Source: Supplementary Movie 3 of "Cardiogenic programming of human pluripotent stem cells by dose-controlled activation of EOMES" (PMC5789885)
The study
The authors remove or switch on the transcription factor EOMES in human pluripotent stem cells, with a transgene controlled by doxycycline, and test its role, and that of WNT signalling, in the formation of heart muscle cells.

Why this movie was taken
It shows cells from an independent induced pluripotent stem cell line (derived from fetal liver fibroblasts) that carries the inducible EOMES transgene on a wild-type background. The protocol for this line is doxycycline at 0.1-0.13 µg/ml for the first 3 days, with the WNT inhibitor C-59 added from day 2. The cells were later dissociated, replated and filmed at day 13. The picture is a single greyscale view, apparently transmitted light, with no fluorescent marker described. There are no labels, clock or scale bar; the frame interval, playback speed and magnification are not given. Some of the 150 frames are duplicates (about 96 are distinct).

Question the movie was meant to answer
What do the replated cells look like at day 13, and do they show any movement; if so, of what kind and where in the field?

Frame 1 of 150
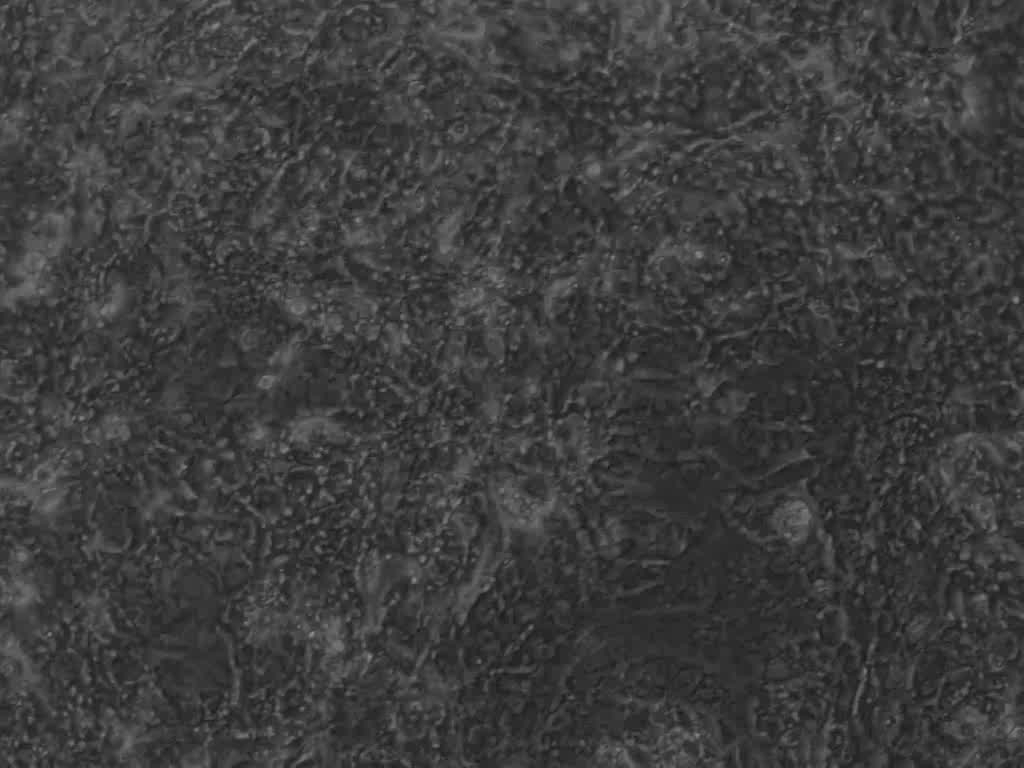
These cells began as human induced pluripotent stem cells and were given a three-day pulse of EOMES, a T-box transcription factor. In embryos and other stem cell cultures, EOMES pushes cells out of pluripotency into mesendoderm and can switch on MESP1, an early cardiac mesoderm gene. C-59 blocks Porcupine, so cells cannot secrete active WNT; lowering WNT after mesoderm forms is known to favour the heart lineage. If this worked, the day 13 cells should include cardiomyocytes. Such cells typically depolarise spontaneously, let calcium in, release more from the sarcoplasmic reticulum and shorten their sarcomeres, while gap junctions pass the excitation to neighbours. The movie therefore tests function: does the replated tissue contract, and do its regions contract together?

At this moment the cells have reattached after dissociation and rebuilt a dense, nearly continuous layer, granular and uneven in thickness, with few traceable borders. Elongated cells or cell edges run through it, and smoother patches probably hold thinner, well-spread cells or little cell cover. Scattered bright, rounded bodies may be loosely attached or dying cells, or small clumps. Transmitted light shows neither sarcomeres nor cardiac proteins, so this still frame cannot establish cell identity or beating.

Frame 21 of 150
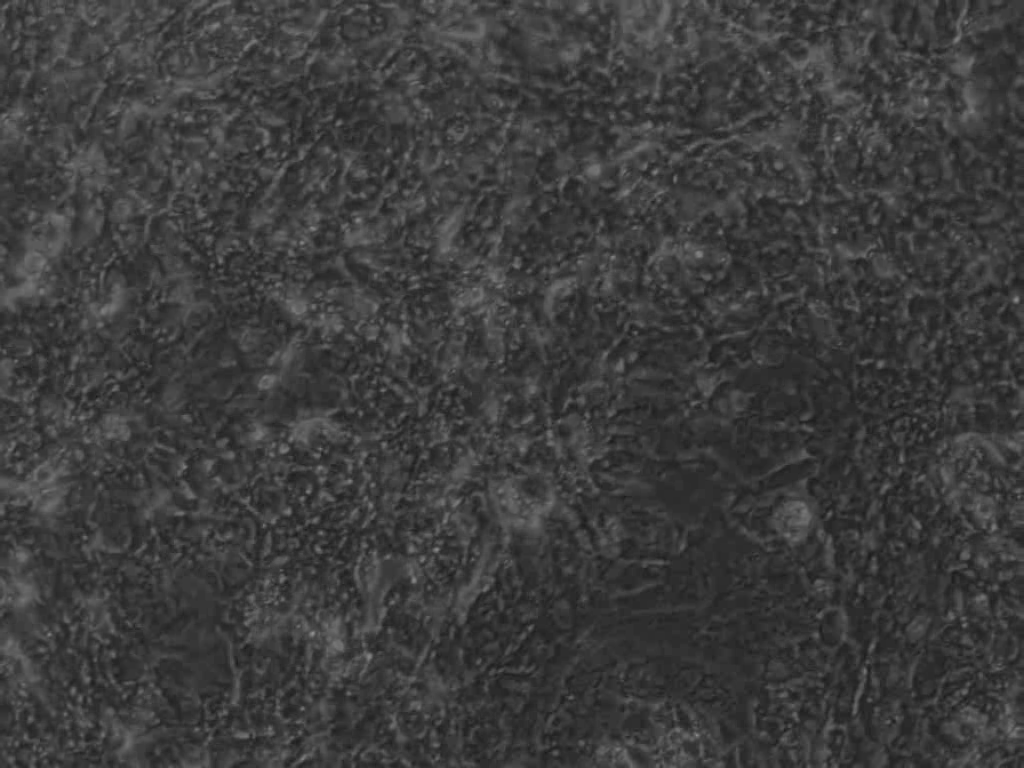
The replated layer contracts and relaxes once here, across nearly the whole view. After four still frames the tissue starts to move at frame 5, is fully shortened by about frame 9, holds for two or three frames, and is almost back at its resting shape by frame 16. The ring-like cluster is pulled away from the smooth patch by roughly a tenth of its own width and then returns. Cells gather toward dense tissue beyond the cluster and toward a second focus beyond the upper smooth patch, while the tissue around the lower patch is stretched. Dish movement would carry everything together, and this does not. The rounded body and the strands beside the smooth patch shift only slightly, so cells there are probably thin, well anchored or non-cardiac.

A quick pull, a brief hold and a nearly full recoil make a cardiomyocyte twitch the likeliest cause; slow actomyosin traction would not snap back. The tissue is drawn first one way and then, within two or three frames, the other, as would happen if neighbouring cells reach full force at slightly different times. In other sheets of stem-cell-derived cardiomyocytes, one spreading excitation likewise starts contraction at several sites (PMC7511828). One cycle does not yet show rhythm, and without a marker the cells' identity remains an inference.

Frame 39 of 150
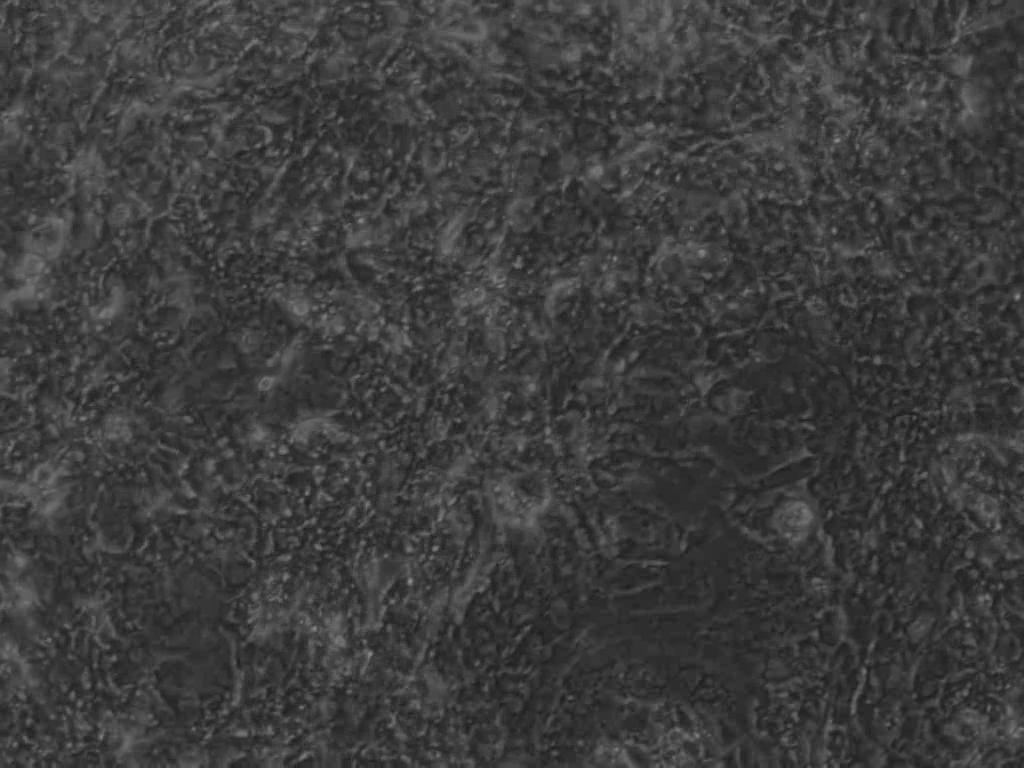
The replated layer rests and then contracts a second time, so the beating repeats. From frame 21 to 36 the tissue is almost motionless, with only a slow, slight easing of the ring-like cluster toward the smooth patch, which may be the tail of relaxation. At frame 37, 32 frames after the first beat began, movement returns within about a frame across most of the view. By frame 39 it has reached about four fifths of its full extent, and the ring-like cluster is again pulled away from the smooth patch. The rounded body and the strands beside that patch again hardly shift.

The tissue repeats the path of the first beat almost exactly, including the early pull one way and the reversal that follows. That reproducibility means the same cells are excited in nearly the same order each time, as expected when gap junctions couple cardiomyocytes to one pacemaker site or to one another. The stillness between beats fits the interval in which cytosolic calcium is low and sarcomeres are relaxed. Two onsets suggest a rhythm but cannot establish its regularity.

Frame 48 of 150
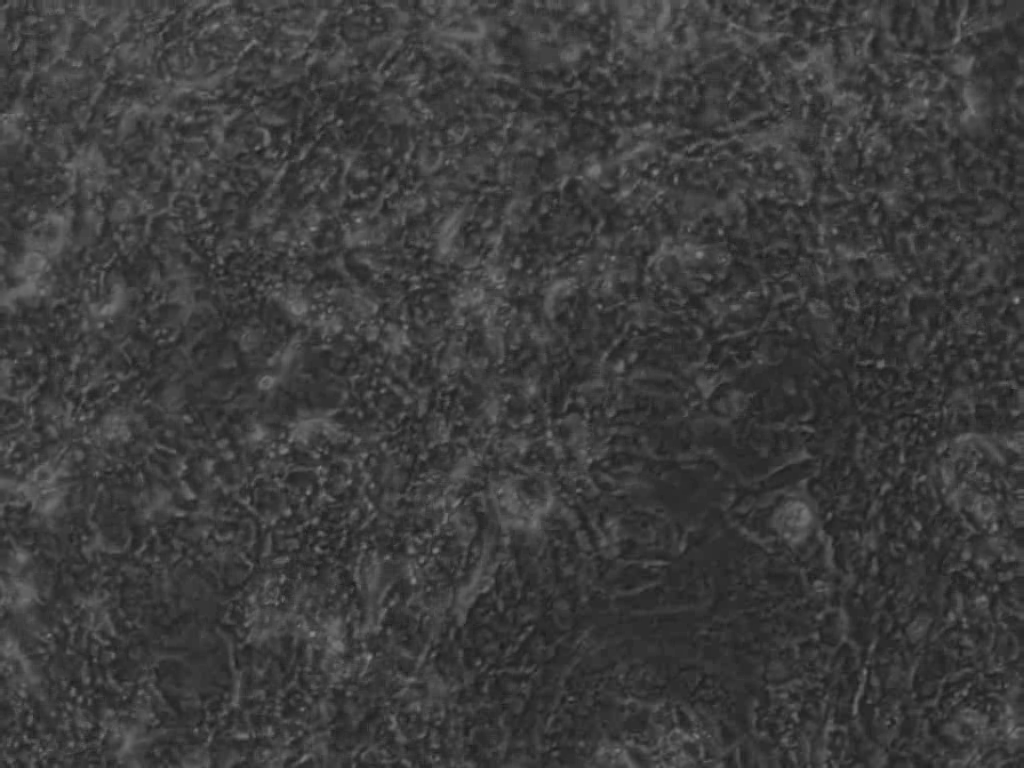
The second beat now runs its full course: the cells finish shortening by about frame 41, hold until frame 43 or 44, and relax by frame 47. The ring-like cluster stays drawn away from the smooth patch during the hold and then springs back. Tissue in the bright-speckled border of the upper smooth patch is pulled only slightly and also returns. The rounded body and strands stay close to their places, so this beat spares the same thinly covered area as the first.

At full shortening the pattern of displacement matches the first beat almost exactly, in size as well as direction. The same cells are therefore developing force and the same neighbours are being towed, which fits a stable, coupled group of cardiomyocytes. The recoil is probably driven by stretched neighbours and adhesions once calcium falls and cross-bridges detach. Each movement lasts about ten frames, roughly a third of the spacing between onsets, leaving a long rest. In the last frame the whole view begins to shift together, which is the dish starting to move and not another beat.

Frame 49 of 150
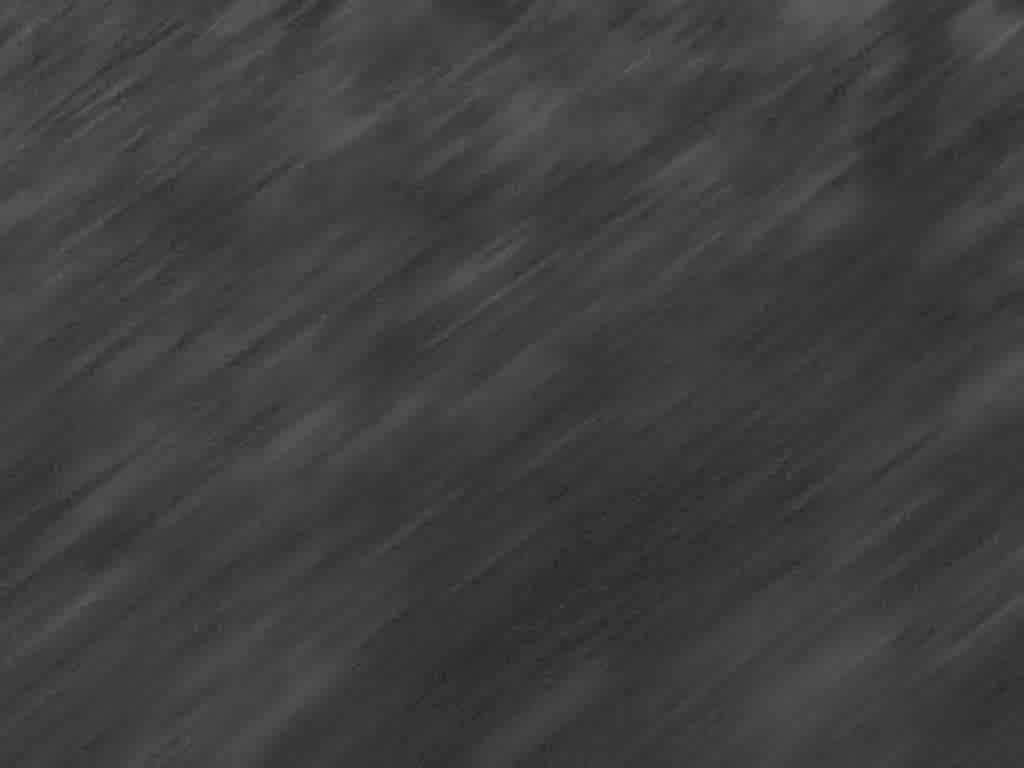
The cells are probably doing nothing new here. Within one frame the whole layer smears into parallel diagonal streaks, and the rounded body, the strands and the smooth patch all vanish into them, which is what happens when the dish or stage is moved during exposure. Cardiomyocytes could not produce this: a twitch shortens cells toward a contracting region, so displacement varies from place to place and fades where cells are thin, quiet or firmly attached. A sheet peeling off the dish would probably fold or leave bare substrate, and neither is visible.

The streaking therefore says nothing about contraction. It arrives just as the second beat has relaxed, so that cycle was seen complete and the first region leaves the view at rest. If a different area comes into view, its cells need judging afresh, since differentiated cultures often mix beating and quiet patches.

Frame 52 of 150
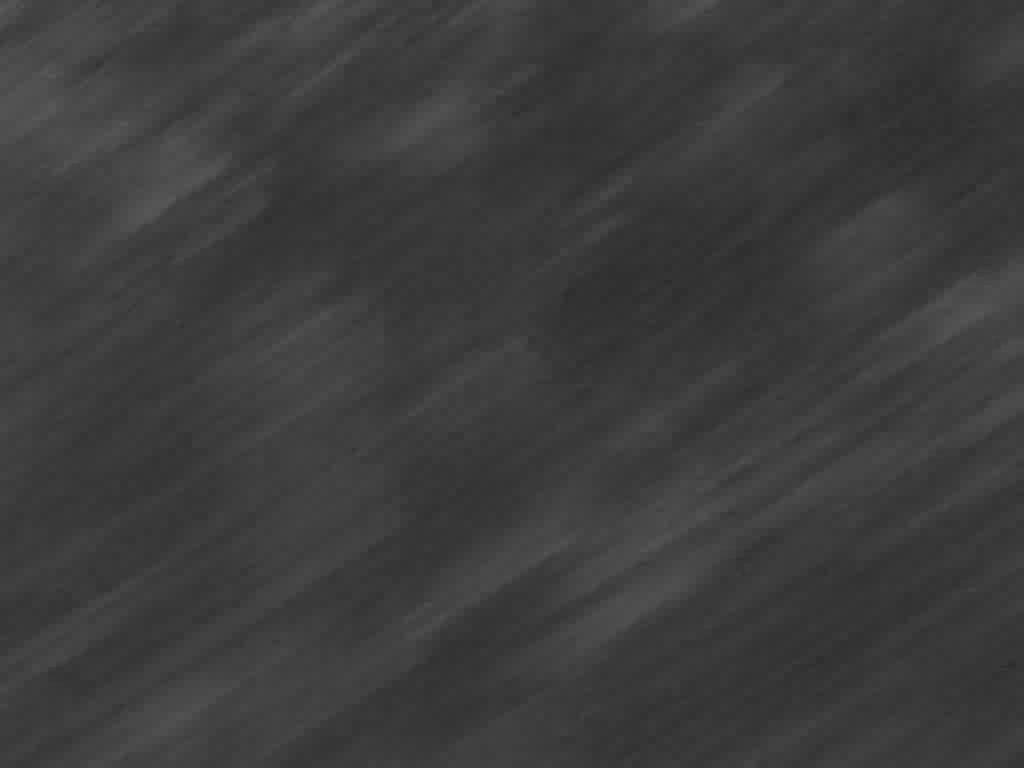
The cells show no behaviour of their own that can be read here, because the culture is still being carried past the lens. The diagonal streaking runs through the whole layer, deepens, eases briefly so that blurred lighter and darker patches of tissue appear, then returns. None of these patches can be matched from one frame to the next, so the view has probably left the first region and is crossing other parts of the replated layer.

The uneven patches fit a culture that varies in thickness or cell density, but they cannot separate cardiomyocytes from other cell types. Any twitch during this passage would be hidden under the much larger displacement of the dish. If these cells share the first region's rhythm, none is due yet, because the last beat began only about 15 frames earlier and the two seen so far were 32 frames apart. Wherever the view settles, beating would have to show as local, repeated shortening and relaxation against neighbours that stay still.

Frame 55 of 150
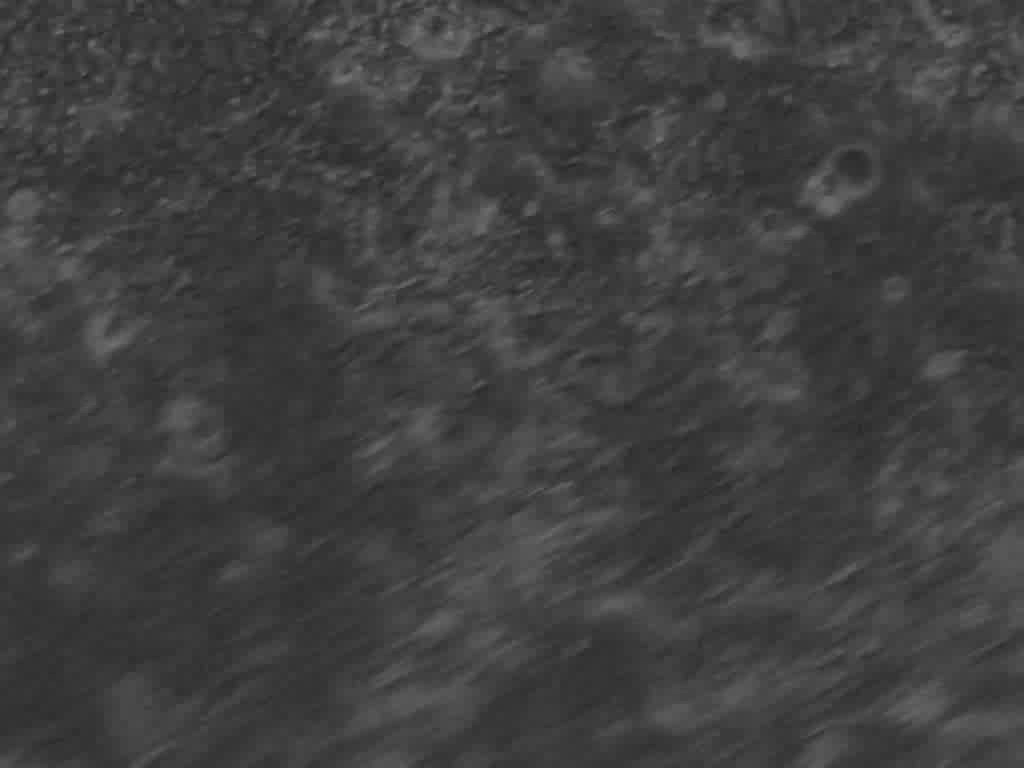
The replated cells come back into view as the dish slows, probably in a different part of the culture, since I cannot recognise the earlier smooth patch or long strands. Here too they form a dense, granular layer, so reattachment after dissociation was not confined to the first area. A rounded body with a dark centre and a bright clump against its side sits among the cells, with smaller bright bodies scattered nearby. It could be a rounded or dying cell with debris, or a small fluid-filled vesicle; without markers its identity stays open.

No contraction can be read yet. The cells sharpen because the dish is slowing, and the streaks that remain in part of the layer mean any small shift could still be stage motion. The rounded body, resolved only in the last frame, gives a landmark: if cardiomyocytes beat nearby, it may be tugged and released repeatedly while distant cells stay still.

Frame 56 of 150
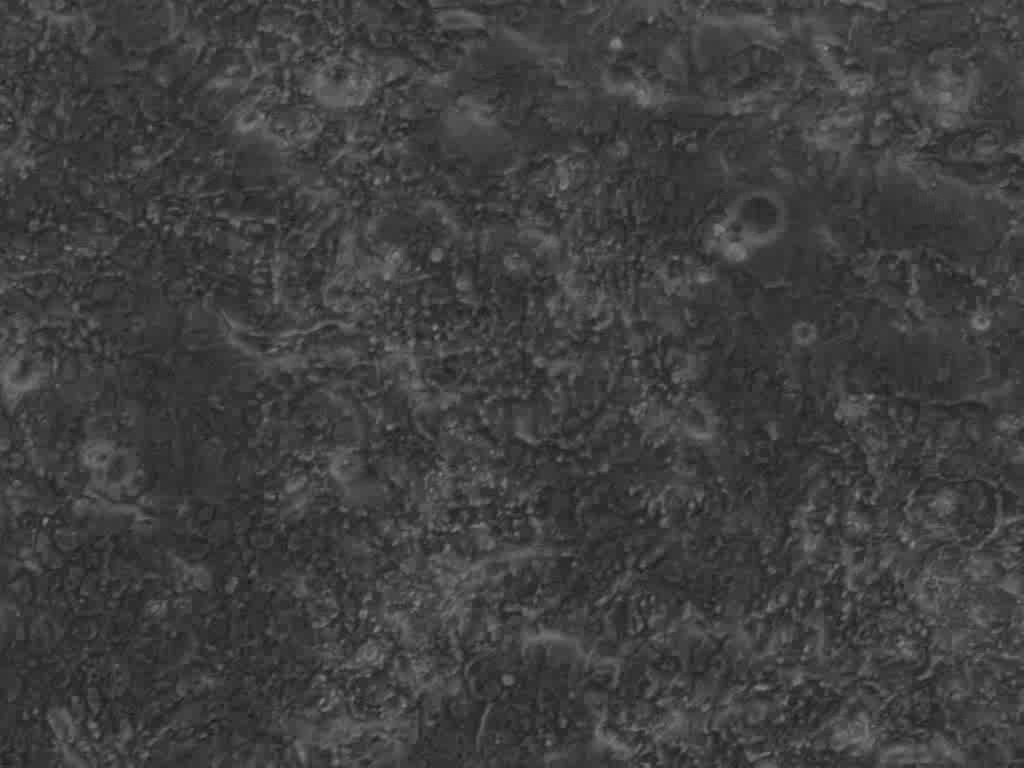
The second region now comes into clear view, and its cells have the same mixed organisation as the first: dense, granular tissue broken by smoother patches, where cells are probably thinner and better spread, with curved ridges or cell edges running between them. The rounded body lies beside one of these smooth patches, and its even rim around a clear centre now makes a fluid-filled vesicle or swollen, blebbing cell somewhat more likely than a compact dead cell.

The cells have not visibly contracted. The rounded body, the small ring-shaped body near it and the paired rounded bodies across the field all shift by about the same distance in the same direction, so the dish is still moving. Shortening cardiomyocytes would instead draw neighbours together and change their spacing. With cell detail restored, a local tug and recoil should be detectable once the dish stops; cell identity and beating here remain open.

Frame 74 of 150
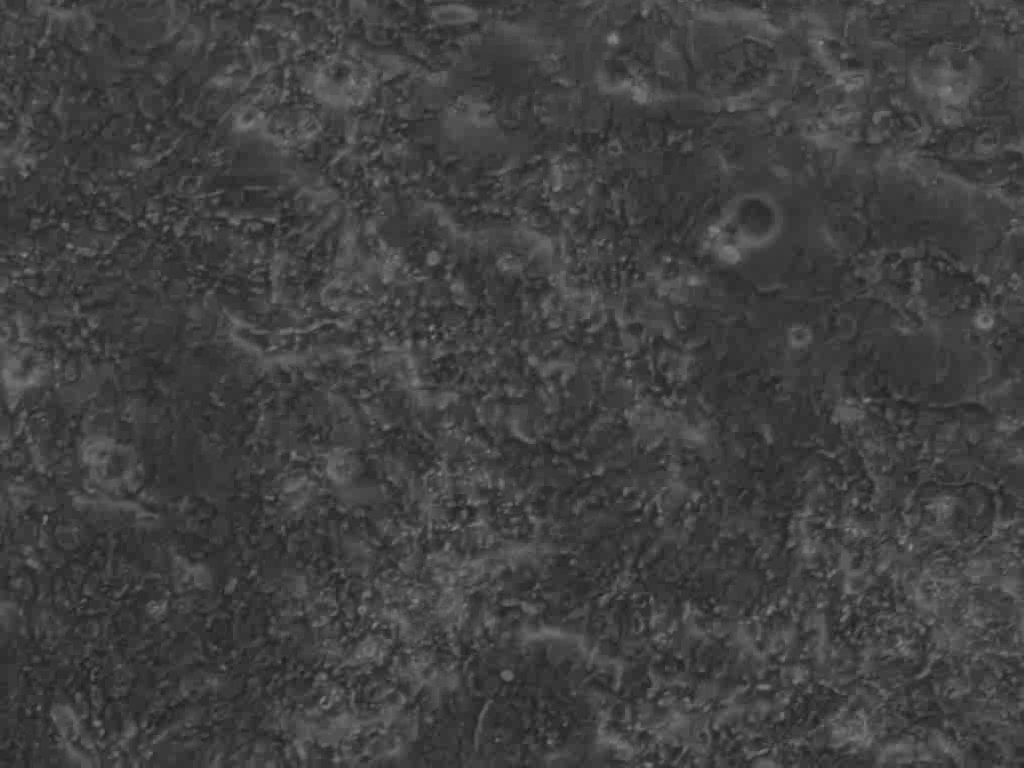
The tissue in the second region contracts, so beating is not confined to the first area. The cells are still until frame 70, showing that the dish has settled. Movement begins at frames 71-72 and is nearly complete by frame 74. The rounded body with its bright clump and the small ring-shaped body below it are drawn about a tenth of the large body's diameter or more toward the central granular tissue. The bright body beyond them moves the opposite way, so the gap widens and the smoother tissue between is stretched. The ridge and the cluster on the far side also shift, but less and in other directions, so nearly the whole view takes part without moving as one piece.

An abrupt pull after complete stillness fits a calcium-triggered cardiomyocyte twitch, with force passed through cell junctions to neighbours and to the passive bodies. The granular tissue is probably where cells shorten, since displacements converge there, and the smoother patch is probably towed. The onset comes about 35 frames after the second beat in the first region, close to the earlier 32-frame spacing. The two regions may therefore share a rhythm, although they were not seen together.

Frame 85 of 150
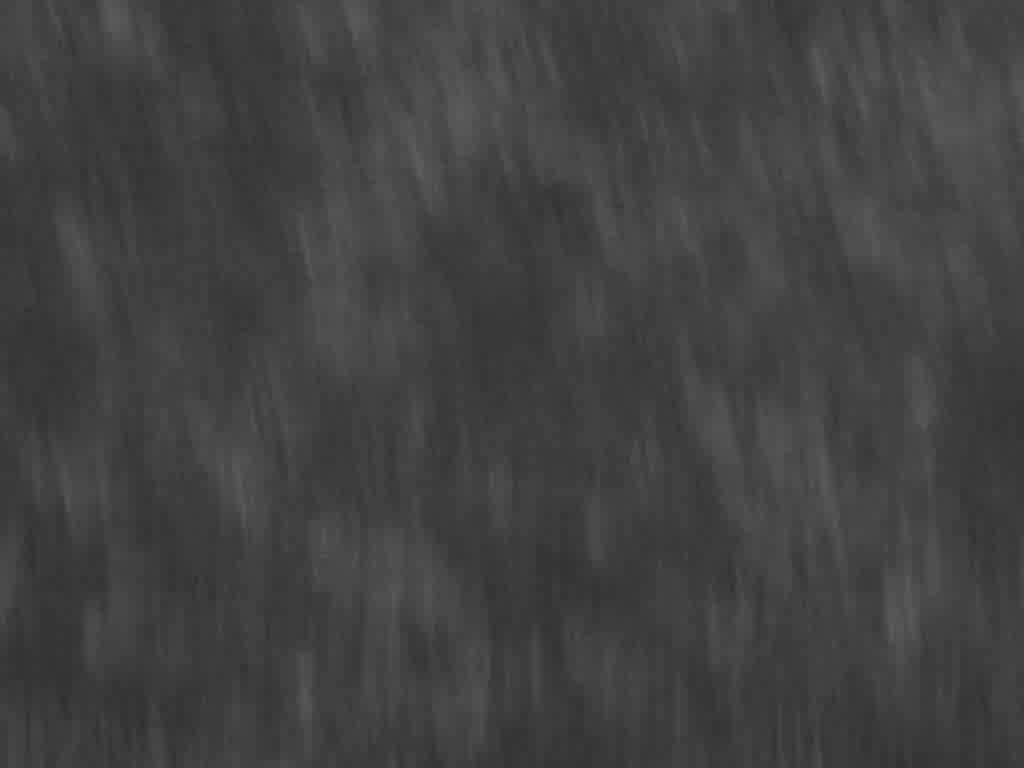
The tissue in the second region now relaxes, completing its beat. The cells stay shortened until about frame 78 or 79, then lengthen over four or five frames. The small ring-shaped body springs back to its resting place by frame 82, while the rounded body with its clump returns a little more slowly and has not quite recovered when the view is lost. The bright body beyond them moves the opposite way, so the widened gap closes. Opposite movements cannot come from the dish sliding. The far-side cluster swings sideways before settling, as if neighbouring cells let go at different times.

A pull, a brief hold and a recoil match the two beats in the first region, so the same process is probably at work here. Relaxation would follow as calcium is pumped back into the sarcoplasmic reticulum and extruded, cross-bridges detach, and stretched neighbours and adhesions pull the cells back. Slow actomyosin traction by non-cardiac cells fits poorly, although the unknown frame interval leaves the true speed uncertain.

The final streaking is the dish moving again. Three beats have now been followed, with onsets about 32 and 35 frames apart; this region has shown one of them.

